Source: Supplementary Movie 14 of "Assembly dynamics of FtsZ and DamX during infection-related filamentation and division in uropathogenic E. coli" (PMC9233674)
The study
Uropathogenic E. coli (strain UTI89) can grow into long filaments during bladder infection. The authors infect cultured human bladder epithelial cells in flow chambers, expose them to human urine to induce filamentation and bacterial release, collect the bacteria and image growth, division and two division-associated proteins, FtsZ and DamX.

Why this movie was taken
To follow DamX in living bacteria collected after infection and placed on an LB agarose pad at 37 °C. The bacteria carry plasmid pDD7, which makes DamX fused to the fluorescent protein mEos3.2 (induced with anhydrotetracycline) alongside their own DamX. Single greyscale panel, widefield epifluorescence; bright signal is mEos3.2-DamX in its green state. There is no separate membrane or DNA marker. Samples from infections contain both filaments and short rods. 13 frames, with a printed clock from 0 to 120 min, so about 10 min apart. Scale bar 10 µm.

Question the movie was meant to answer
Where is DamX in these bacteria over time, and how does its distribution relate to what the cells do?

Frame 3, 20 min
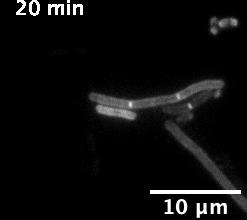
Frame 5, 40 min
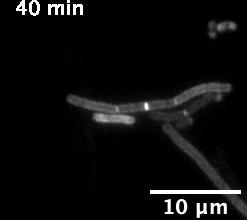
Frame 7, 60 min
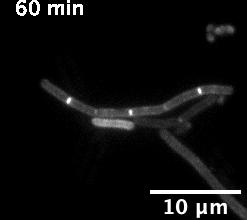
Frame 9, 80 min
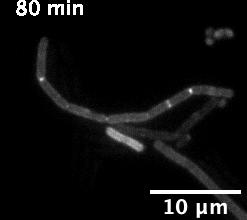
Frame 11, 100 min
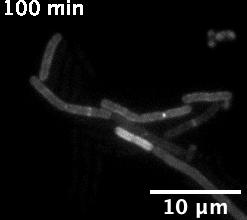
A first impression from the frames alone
The interval from DamX arrival to visible parting seems to shorten with each division round, in two separate cells. Seen: the filament's first-round bands form by 10 min, yet those junctions still look joined at 100 min, about 90 min later or more. The faint neighbour's first band, also present at 10 min, parts only around 90-100 min. Second-round sites banded at 40, 50 and 60 min part by about 90, 100 and 90 min (30-50 min). The earliest third-round site goes from band at 80 min to DamX at the end of one half at 110 min. Inference: the first divisions after filamentation may be slow in septum completion or envelope splitting, with the machinery recovering later. A similar delay in an unconnected cell argues against a quirk of one chain. The sample is very small and frames are 10 min apart.

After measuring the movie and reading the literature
First divisions after filamentation finish later than following ones
In one recovering bacterial filament, both of the first division sites took about twice as long or more to come apart as the three that followed, but a second filament shows only a small difference, later sites are not shown to be faster still, and the paper already reports that first division rings last longer.

When a filament of uropathogenic E. coli returns to dividing, do its first division sites take longer to finish? The decisive test, a membrane marker, cannot be run here, so the cause stays open.

What is seen: in this filament, 2 of 2 first-round sites are slower than 3 of 3 second-round sites. Two DamX bands appear between 0 and 10 min, fade, and narrow to a small dot only at 60-70 min. The left junction shows a dark notch at 120 min; the right one bends but shows no gap by the end. Three bands arriving at 40-60 min part at 90-100 min, an interval of 30-50 min. One faint neighbour, already weakly banded at 0 min, parts by 100 min.

The further claim, that each round is faster, is not shown. One third-round site takes about 30 min, but two others first visible at 80-90 min are still whole at 120, and the movie's end hides any long interval.

Movie 13, the only other testable movie, speaks mostly against a large effect. Its first bands collapse in 40-50 min, the second in about 40 and later ones in 30-40. In brightfield, its two first-round sites part after about 50 and 60-70 min, the second after 50 and four later ones after about 40. That is a weak trend at 10-min sampling, without a delay of 90 min or more. The brightfield also shows closed cell ends at kinked junctions that still look joined in fluorescence. Parting judged from DamX alone is therefore late, and the longest values in our movie may be cells held together like a hinge.

The source paper asked this question. It reports 56 min from first ring to first division and 15 min more to the second, plots five filaments, and notes that 23% of second-generation rings pinch off before the first. Its Fig. 6g shows another filament with 100 min for the first ring and 50 for the second. Our movie is its Fig. 6a, though the authors call the outer 50-60 min rings third generation. Recovery from an unrelated filamentation in E. coli also begins with a long wait.

I judge the finding partly confirmed and essentially reported. Slow first divisions during recovery are the likeliest main cause (about 55%), because band narrowing itself is slow; hinging is a strong rival for the final parting time (about 35%). A separate late, DamX-poor stage rests on three junctions, was not repeated in Movie 13, and gets 8%.

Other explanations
1. Mechanical hinging: about 35% as the main cause of the very long 90-110 min values. First-round junctions may be divided but held end to end. For: J2's DamX is nearly gone by 70-80 min and it is sharply bent by 90, yet no gap appears; in SM13, brightfield shows closed ends at kinked junctions whose fluorescence still looks joined (site A at 70-80 min, T1 at 90); paper PALM shows DamX left at separated septa (Fig. 5j). Against: C, the most interior site, parts by 90; hinging does not explain slow narrowing of the bands.

2. Sampling and truncation: certain to affect the round-3 claim, about 5% as the whole story. The movie stops at 120 min, the one finished third-round site was chosen, onset is uncertain by 10 min. It does not erase about 110 or more against 30-50 min.

3. Tagged DamX impeding separation: under 5%. All rounds carry the tag; the paper reports no effect of pDD7 on growth or division. No tag-free control movie of ring timing exists.

4. Bleaching or focus: under 5%; steady reference rod and bright new bands at the same time.

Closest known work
- PMC9233674, the source (opened): nearest. Same: first rings last longer, with averages and an example (Fig. 6d,e,g,h). Left as new: only per-site ring-to-parting times for this movie and the split into narrowing and late parting.
- PMC6133276 (opened): E. coli filaments made by lowering FtsZ take about 260 min on average to a first division after inducers are removed. Same: delayed first division on recovery. Differs: measured from inducer removal, no per-ring timing in the passages read.
- PMC4981707 (opened): damX needed for reversible UPEC filamentation; no per-ring timing in the passages read.
- PMC12440217 (listing only): daughter-cell separation by amidases, background.
- The source's ref. 31 (antibiotic-filament reversal) is known to me only through the source; my searches did not return it.

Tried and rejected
- Bleaching or focus drift: rejected by the steady bright rod.
- Midline dip as an objective parting score: too insensitive at a known parted site; support only.
- Bend angle as a parting score: J1 and J2 already lay in curved stretches (about 20 deg) at 10 min.
- 'First rings are always weaker, therefore slower': SM13's first ring B (134 body units at 30 min) matches later rings (91-157), though A is at 102.
- Brightfield check of SM13 parting: run at second pass; gave a weak fall and showed that fluorescence alone scores parting late.
- SM7 (FtsZ): rings exist before the movie starts, so no arrival times. SM11: greyscale growth movie without visible rings.

